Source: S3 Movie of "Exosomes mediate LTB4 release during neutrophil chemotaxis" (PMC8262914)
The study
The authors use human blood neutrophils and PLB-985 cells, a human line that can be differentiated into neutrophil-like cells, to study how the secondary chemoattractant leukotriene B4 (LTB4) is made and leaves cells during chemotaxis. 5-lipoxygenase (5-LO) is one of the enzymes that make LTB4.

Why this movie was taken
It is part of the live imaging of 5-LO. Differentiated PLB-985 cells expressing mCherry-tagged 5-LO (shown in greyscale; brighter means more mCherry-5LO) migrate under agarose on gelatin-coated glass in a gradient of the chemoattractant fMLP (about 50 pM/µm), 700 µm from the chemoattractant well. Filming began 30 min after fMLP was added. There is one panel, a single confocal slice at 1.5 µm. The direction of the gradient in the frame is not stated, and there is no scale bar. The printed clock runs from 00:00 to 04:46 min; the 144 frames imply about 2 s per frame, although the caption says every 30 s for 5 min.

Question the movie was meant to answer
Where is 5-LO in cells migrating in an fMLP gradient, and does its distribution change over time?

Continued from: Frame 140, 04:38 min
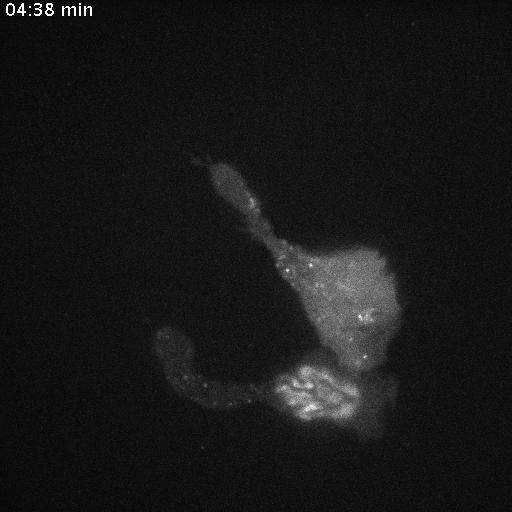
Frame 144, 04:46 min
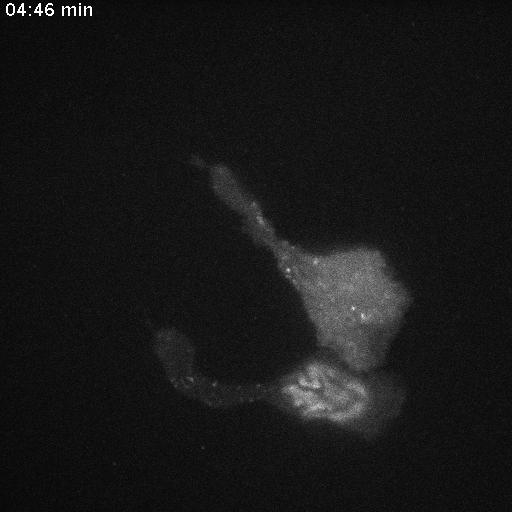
Both cells advance at the front while their rears stay stuck. The lower cell's nucleus edges steadily forward and its lamella gains ground, while the tail tip stays put. The upper cell pushes out a blunt point on its free margin, mostly after 04:42, probably by actin protrusion. Its tail bulb slims and bright 5-LO material moves from it into the neck, so rear contraction is probably emptying a tail whose end is still held by a fibre. That weakens my earlier suggestion that the tail puncta are anchored.

In the upper front, the spot and haze resolve into a pair at 04:42 that then separates slightly, supporting movement through the slice over dissolution. The lower nucleus keeps its winding bands. Its margin is no brighter on average than its interior, so this level gives no sign of 5-LO gathered at the rim.

Across the movie, 5-LO stays mainly nuclear wherever a nucleus lies in the slice, with a diffuse cytoplasmic pool and mobile puncta. A group of puncta persists in the upper cell's front from about 03:00, through repeated slice shifts, but nuclear export or recruitment to that site is not shown, and one slice cannot exclude redistribution within the nucleus.

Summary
Crawling neutrophil-like cells protrude with actin at the front and contract with myosin at the rear. Neither protein is labelled here, so these forces are inferred. In known biology, activated 5-LO moves to the nuclear envelope and joins FLAP (PMC6368329) to start LTB4 synthesis, which relays the fMLP signal to neighbours.

Both cells were already polarised at 00:00, with most visible mCherry-5LO in stretched, lobed nuclei. By 01:50 the upper cell had bunched its nucleus behind its front, and the lower cell, after an early backward slip, was moving nuclear material forward through its waist. The upper cell's tail looked detached from 00:36, but cytoplasm seen at 01:52 and 02:34 showed it was tethered.

The fronts then crowded together. The upper cell slid a corner past its neighbour from 02:54, reopened an older corner by 03:52 and merged both by 04:06. By 04:46 both fronts had advanced while the tails lagged on thin, probably adhesive fibres. Both cells jump forward between 03:58 and 04:00, probably a gap in filming that the clock hides.

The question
The movie answers this partly. It shows 5-LO mainly in the nucleus, with a diffuse cytoplasmic pool and puncta in fronts and tails (00:00, 01:50). A change over time is not shown. The lower nucleus goes from largely saturated to bright bands, but mostly in abrupt steps shared with the upper cell (02:34, 03:34–03:38, 03:54, 04:04), and it fills in again at 03:16 and 03:30. Slice shifts, with possible bleaching, explain this better than movement of 5-LO. Once unsaturated, from 04:06, its margin is at most about a tenth brighter than its interior. In the paper's S2 movie, by contrast, a uniformly stimulated cell's nuclear interior falls to about half its rim within 5 min. Unstimulated nuclei in S1 already have furrows, so bands alone do not report activation. This slice may graze a folded underside, so envelope movement is not excluded. The upper nucleus largely leaves the slice after 03:54, so its late 5-LO location is unknown; this is not evidence of export. A group of front puncta persists from about 03:00, but no marker shows its origin.

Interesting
1. 5-LO puncta collect at the upper tail's body-facing end, and bright material enters the neck by 04:46. In the paper's S4 movie, most 5-LO puncta outside the nucleus overlap CD63, so these are probably vesicles, perhaps carried forward by contraction. Their presence is clear; transport is only moderately certain. Volume imaging with CD63 and endogenously tagged 5-LO, with and without myosin inhibition, could test this.

2. The lower nucleus reshapes as it passes through the waist. In neutrophils crossing 3 µm gaps, nuclear squeezing increases envelope-derived vesicles (PMC12922757), so this squeeze might bud off 5-LO vesicles. The reshaping is clear; no budding is seen, so the link is speculative. Unsaturated z-stacks with LBR or FLAP markers, in cells crossing channels of different widths, would count vesicles before and after.

3. The upper cell keeps two fronts near its neighbour, then merges them (03:52–04:06), while one puncta group stays in that front. Crowding may split the front, or locally released LTB4 may guide it. The split and the group are visible; their cause is uncertain. Compare isolated and touching cells, with an actin reporter and an LTB4-receptor blocker.

